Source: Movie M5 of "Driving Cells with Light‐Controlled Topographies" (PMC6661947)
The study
The authors culture cells on glass-bottom dishes carrying arrays of micropillars made of a light-responsive azopolymer (poly-DR1M). They project patterned, polarized 532 nm laser light through an inverted microscope, all at once rather than by scanning, to test whether substrate topography can be controlled with living cells on board.

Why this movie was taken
It illustrates the work-flow for a single target cell. MDA-MB-231 human breast cancer cells are attached to the pillars. A mask is made from a bright-field image of the target cell, and a laser pattern complementary to the cell outline is projected, so that the surroundings are illuminated and the cell itself is meant to be spared. The laser is linearly polarized, with one direction over the whole irradiated area. Single bright-field panel, no fluorescent marker, 20× objective; stated exposure about 140 s. Pillars are fabricated with a 4 µm × 4 µm cross-section and 1.3 µm height. The yellow clock gives seconds, from 0 to 135 s. No scale bar.

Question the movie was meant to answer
What happens to the pillars and to the target cell during the masked exposure, where, and how soon?

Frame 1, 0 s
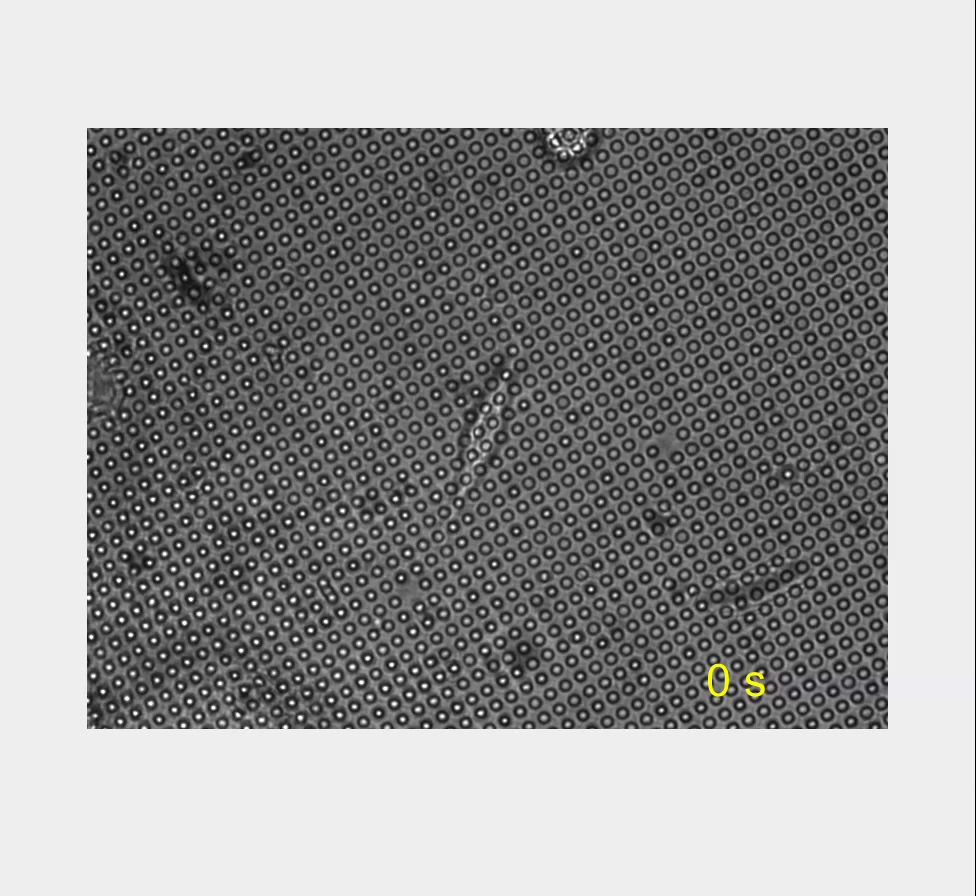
A living breast cancer cell is resting on a substrate that can itself be reshaped by light. MDA-MB-231 cells are mesenchymal-like and motile. In general, they grip surfaces through integrin adhesions tied to contractile actin, so the shape of the surface can affect where they adhere and how they spread. The pillars are the responsive part: in azopolymers, DR1-type azobenzene groups cycle between trans and cis under green light, and polarized light typically drives the material to move along the polarization axis. The masked exposure tests whether the surrounding pillars can be reshaped while those beneath the target keep their form and the cell stays undisturbed.

At 0 s, the target cell, near the middle of the array, is a slender spindle about two pillars wide and several long, with tapered ends. Pillars show through its thin body, consistent with a spread, attached cell, although adhesions are not visible in bright field. A rounder, refractile cell at the upper edge is probably less spread. The pillars still form a regular lattice of compact, roughly round profiles, with no elongation around or beneath the target. Their centres vary in brightness across the array, probably from focus or tilt, so elongation will be the safer sign of a response.

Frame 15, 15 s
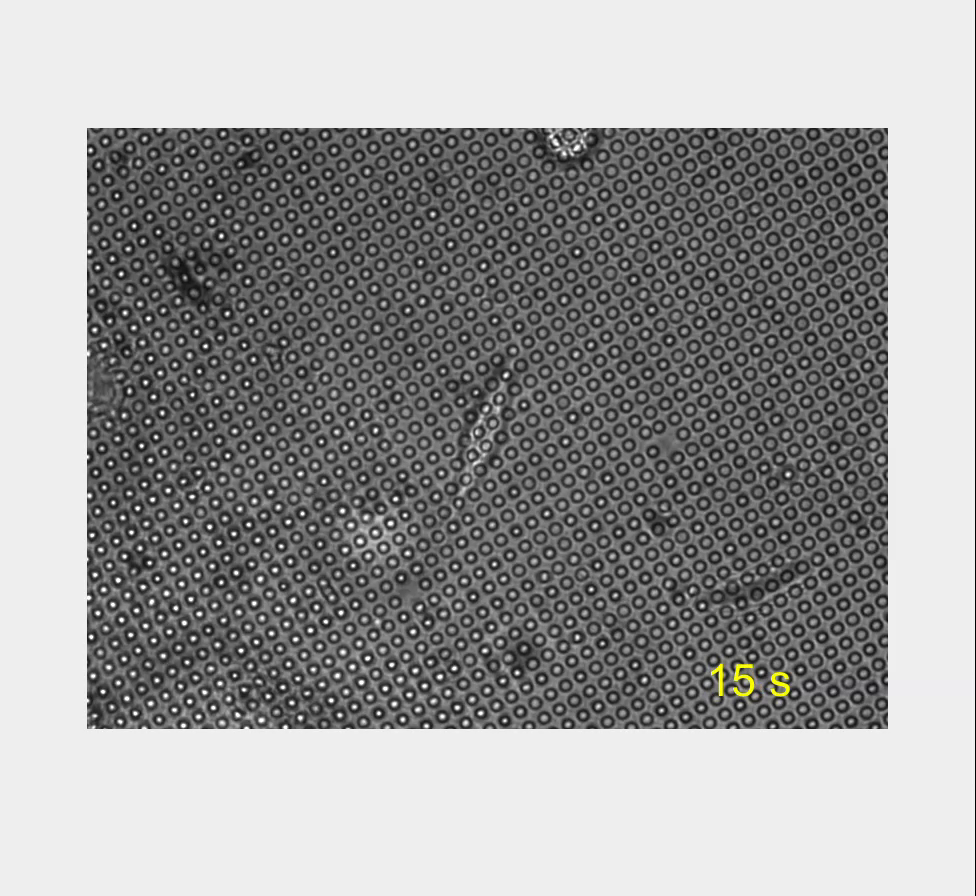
The target cell and the pillars have not visibly responded by 15 s. The cell keeps its slender spindle, with both tapered ends over the same pillars. That is consistent with its attachments holding, though a slow migratory cell would be expected to move little in so short a time, so this is not yet evidence that the mask protects it.

The pillars around and beneath it remain compact and round, with no common direction of stretching. Either effective exposure has not yet begun, or too little azopolymer has moved to show at this magnification; the frames cannot separate these. Azobenzene switching itself is far faster than this in general, but shape change needs many cycles to add up to bulk flow.

The medium is carrying loose material over the array. From about 11 s two hazy bright patches enter from beyond the cell's right side and sweep along parallel, straight paths at the same speed. The brighter one crosses directly over the target just before 15 s and now lies southwest of it. Both are probably out-of-focus floating cells or debris, and the spindle and pillars look the same after the passage, so the brief brightening over the cell is not a cell response.

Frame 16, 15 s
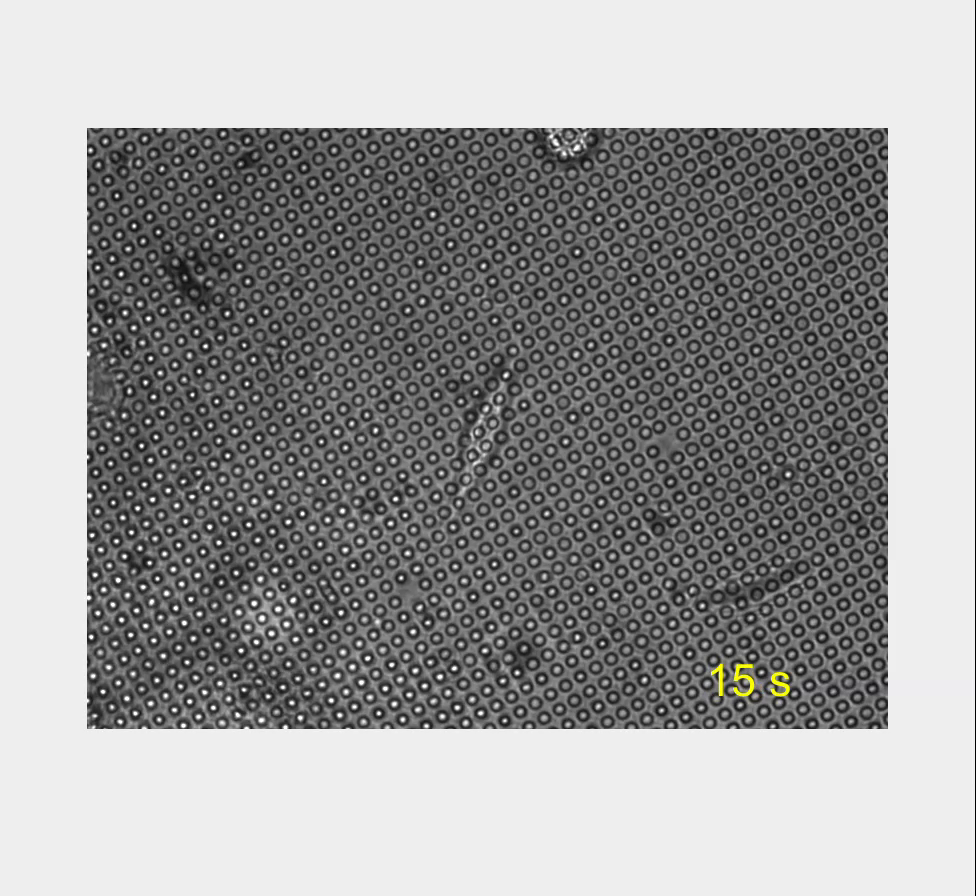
[clock 15 s, later frame] Neither the target cell nor the pillars have visibly changed: the cell keeps its spindle with both tips over the same pillars, and the pillars beside and beneath it are still round, with no shared axis of stretching. Any azopolymer flow so far is therefore too small to alter a pillar's outline at this magnification, and the cell has not yet been tested by a changing surface.

The hazy bright patch has moved several pillar spacings farther from the cell. The pillars it left look as they did elsewhere in the array, and those now within it are brighter but still round. This supports the earlier reading of something floating above the focal plane, perhaps a loose cell or debris carried by the medium, and weighs against a local polymer response, which should stay in the illuminated area and leave a lasting shape change.

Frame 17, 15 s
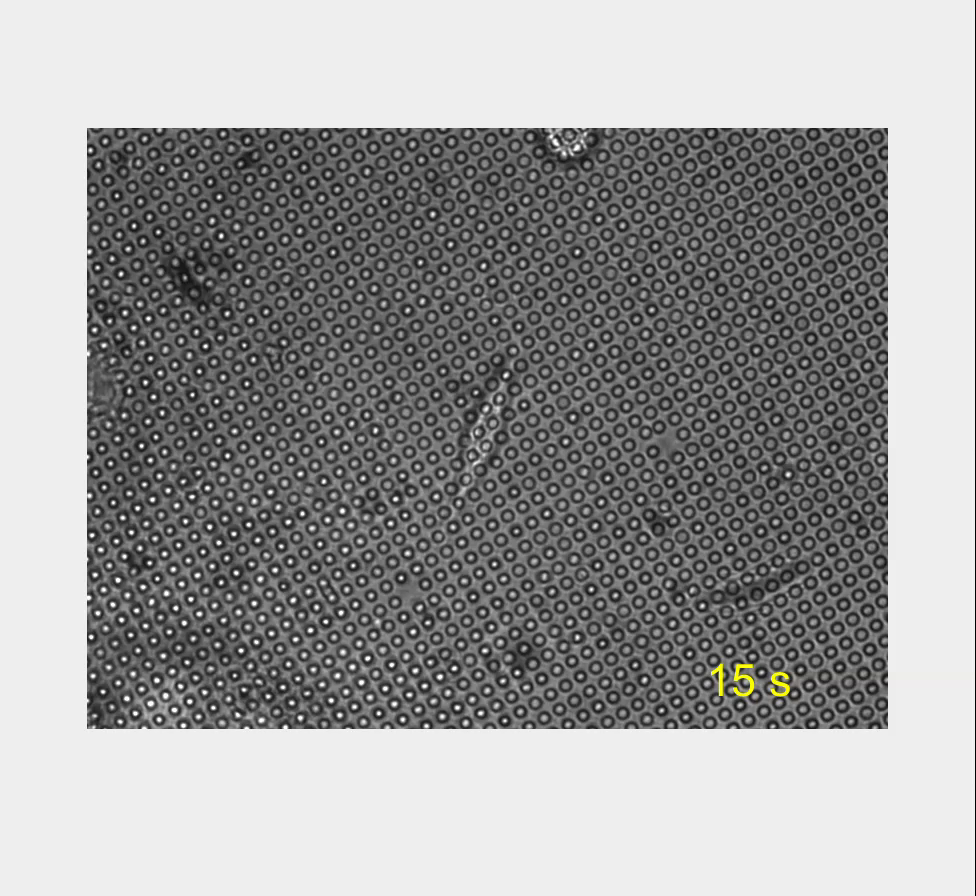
The target cell still shows no response: the spindle keeps its outline with both tips over the same pillars, and the pillars beside and beneath it remain round. Almost all of the exposed array is round too, but a few isolated pillars west of the cell have lost contrast in their dark rims. That could be the first azopolymer softening at their edges, though it is too slight and too scattered to call flow yet, so nothing yet distinguishes the masked cell from its surroundings.

The hazy patch has travelled roughly seven and a half more pillar spacings away from the cell, and the pillars it uncovered are round and regularly spaced. With pillars 4 µm wide, that is at least about 30 µm, and successive images are about a second apart because the clock advances 5 s every five images. MDA-MB-231 cells crawl at a median of about 0.6 µm per minute on culture plastic (PMC4049640), so this rules out migration on the pillars and strengthens the earlier reading of passive drift in the medium, although the object's identity stays unknown.

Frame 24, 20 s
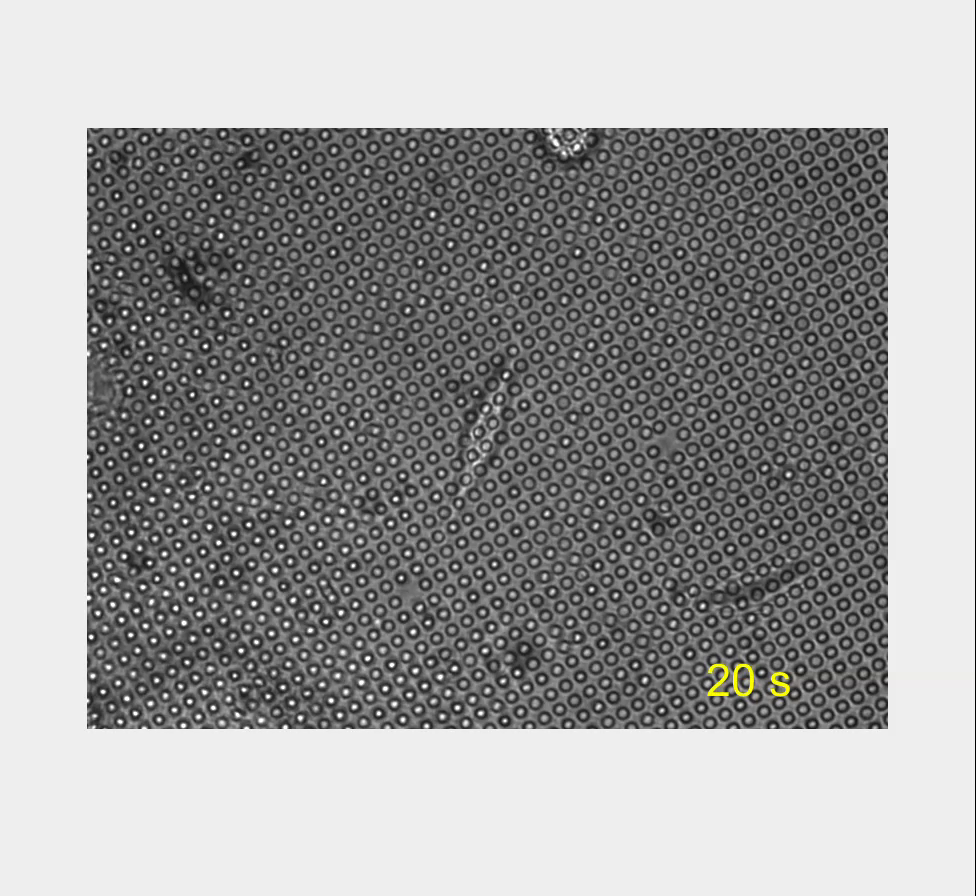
The azopolymer has probably begun to flow in a scattering of exposed pillars, while the target cell still holds its slender spindle with both tips over the same pillars. The pillars beneath and immediately beside it remain round, and its attachments show no sign of letting go.

West and southwest of the cell, the few pillars whose rims had faded now show faint streaks in the gaps beside them. These marks stay at the same pillars and strengthen over several seconds, they run in one shared direction, and pillars around the target do not gain them. Drifting material would move on, and a focus change would affect every pillar alike, so early mass transport is the better reading. Only about one exposed pillar in a hundred is clearly stretched so far, which suggests that local light dose or small differences between pillars decide which yields first.

The drifting hazy patch has left the field, and most of the pillars it covered are still round and evenly spaced, which fits the earlier reading of something suspended in the medium.

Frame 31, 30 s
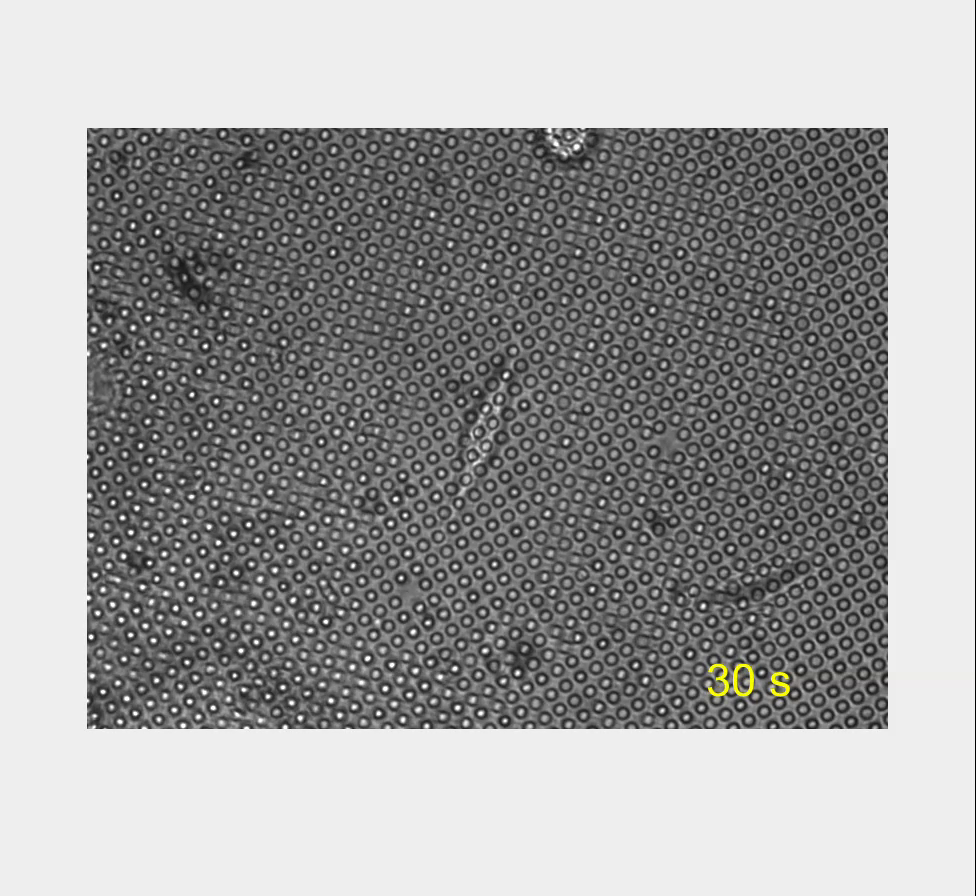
The azopolymer pillars now appear to be yielding to the light, while the target cell stays put. Between 25 and 30 s, fine streaks appear beside many pillars away from the cell. They share one direction, running nearly across the spindle's long axis, and blur the pillars' once-round edges. Because they persist and strengthen, including where faint streaks were seen southwest of the cell at 20 s, they favour early mass transport over a passing focus change. Repeated trans-cis cycling is probably softening or fluidizing the polymer and drawing it outward along the polarization axis, although that axis is not shown.

The response is patchy, perhaps because the laser intensity is uneven, and many pillars still have round cores. Pillars beneath and close around the cell remain round, as expected if the mask spares them, but its boundary is not yet sharp. The spindle keeps its outline and both tip positions, so there is no visible retraction; its adhesions may simply not have met a reshaped surface.

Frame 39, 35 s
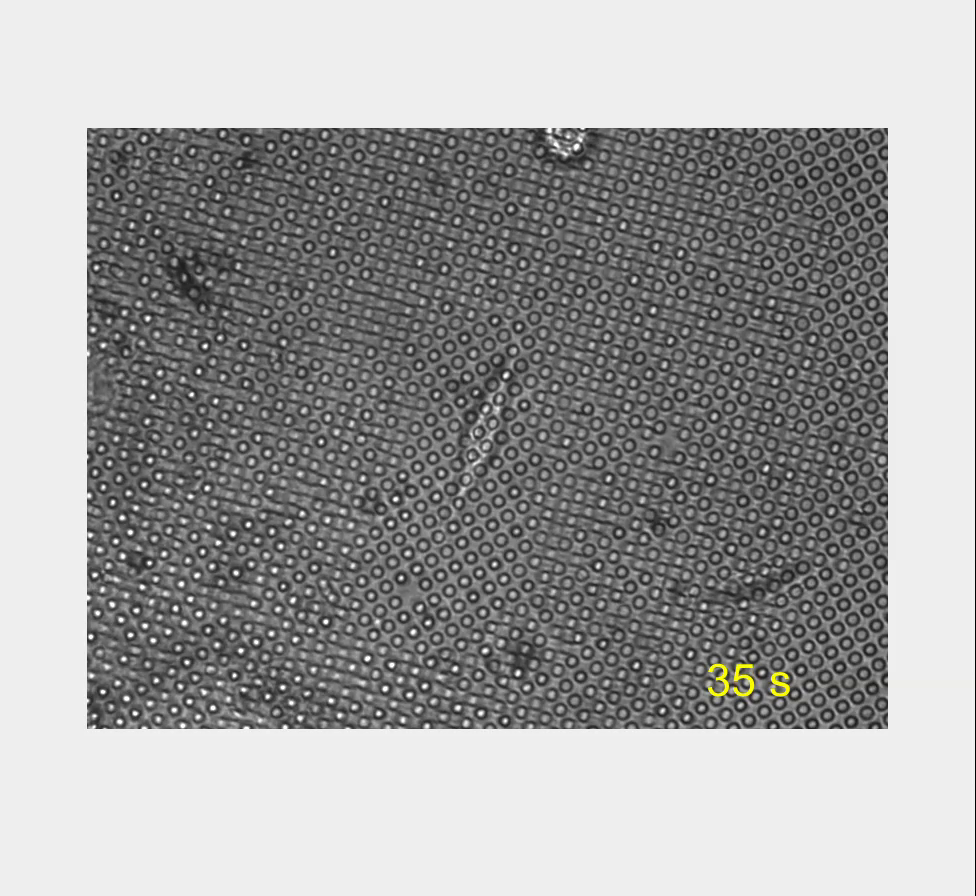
The azopolymer is now clearly flowing in one direction throughout the exposed array, while the target cell stays on unreshaped pillars. The isolated streaks of 30 s have multiplied and linked into long, parallel lines, and many round profiles have become short bars that nearly meet or join their neighbours in the row. Growth along one shared axis is what polarization-driven mass transport should produce, and a focus change would not, so the earlier tentative reading is now much stronger. The flow is advancing unevenly: only about a quarter of the exposed pillars are strongly stretched, and most others still have round cores.

A spared zone now stands out around the cell. It is broader than the spindle and extends well beyond its lower tip, so the mask probably has a wide margin or local intensity is low. Pillars at the far right also stay round, probably near the beam's edge, so roundness alone does not prove masking. The spindle shows no retraction or rounding, but its adhesions still rest on unchanged pillars.

The rounder cell at the upper edge differs: the pillars at its right flank have turned into bars, and both sides of the cell have begun to shift leftward together, by about a tenth of a pillar spacing. This is small, but the target shows no such shift.

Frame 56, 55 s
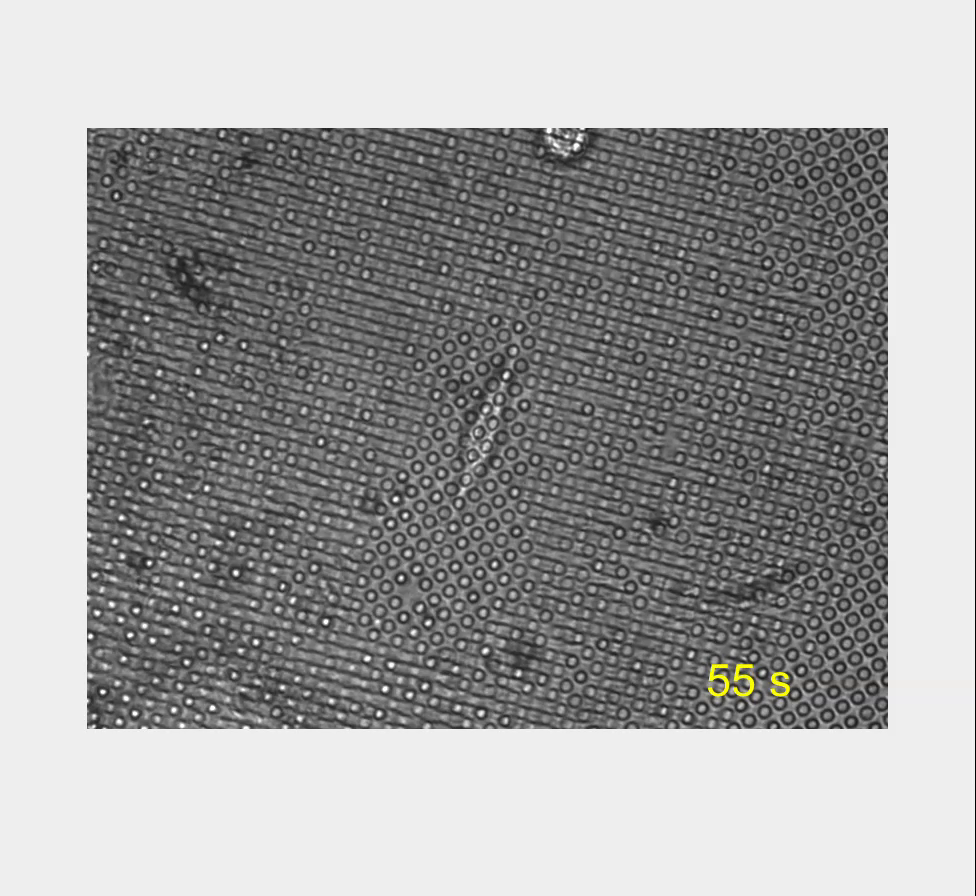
The pillars outside the mask are now fusing into continuous ridges, so the surface is changing from separate posts to parallel lines while the target cell keeps its original footing. The short bars of 35 s lengthen steadily and join end to end along the same axis, and nearly two thirds of the exposed pillars are now clearly stretched. Scattered round pillars persist within these rows, so neighbours respond at different times. Uneven laser intensity probably contributes, and each link may also need a pillar to stretch far enough to touch the next. Reshaping also creeps toward the far-right edge, as expected if weaker light there simply takes longer.

The spared zone has sharpened as pillars at its margin joined the lines. It remains wider and longer than the spindle, especially beyond the lower tip, whereas the lines come closest on the cell's right flank. The spindle and both tips have not moved.

The rounder cell at the upper edge is moving as the pillars around it reshape: both its sides have slid leftward by about a fifth of a pillar spacing, with no change in width. The spreading polymer may be carrying it, or it may be losing grip on one side and being pulled by the other; slow crawling is also possible. Neither cell shows acute rounding, but later harm is untested.

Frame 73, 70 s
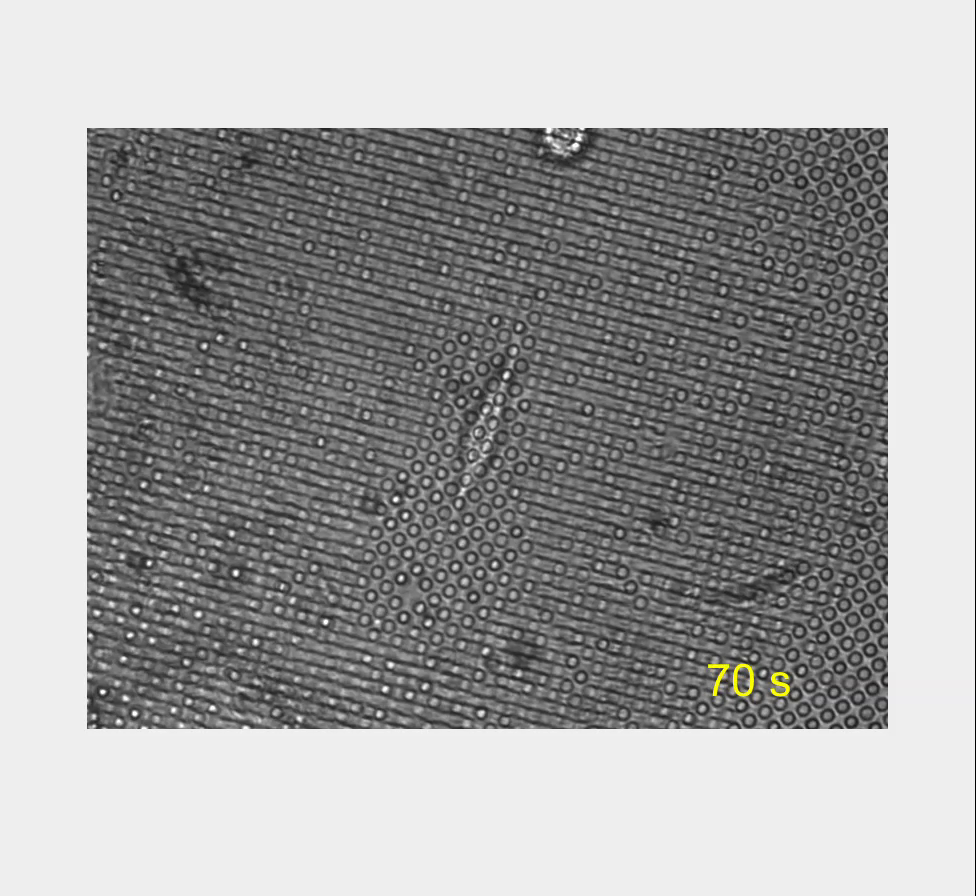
The azopolymer is now mostly finishing ridges it had already begun. Many of the round pillars left within the rows have stretched and joined their neighbours, so about 85% of exposed pillars are clearly stretched, and the lines run longer with fewer breaks, especially between the cell and the right side. The stragglers convert along the same axis as the rest, so they were probably delayed, not unresponsive. Because many sit between pillars that fused earlier, a smooth intensity gradient alone does not explain the delay; fine-scale light variation or small differences between pillars may contribute.

The two unreshaped regions now behave differently. Toward the far right the reshaped front still thins out the round pillars, consistent with weak light slowly accumulating dose. Around the target, the spared zone loses only a few pillars at its margin, as expected if the mask keeps light there very low.

The spindle keeps its outline and both tips over round pillars. The cell at the upper edge continues its slow leftward slide, now about a quarter of a pillar spacing from where it began, without rounding further or narrowing. It has no visible shielded zone, so the contrast with the stationary target fits an effect of substrate flow, though one cell cannot establish the cause.

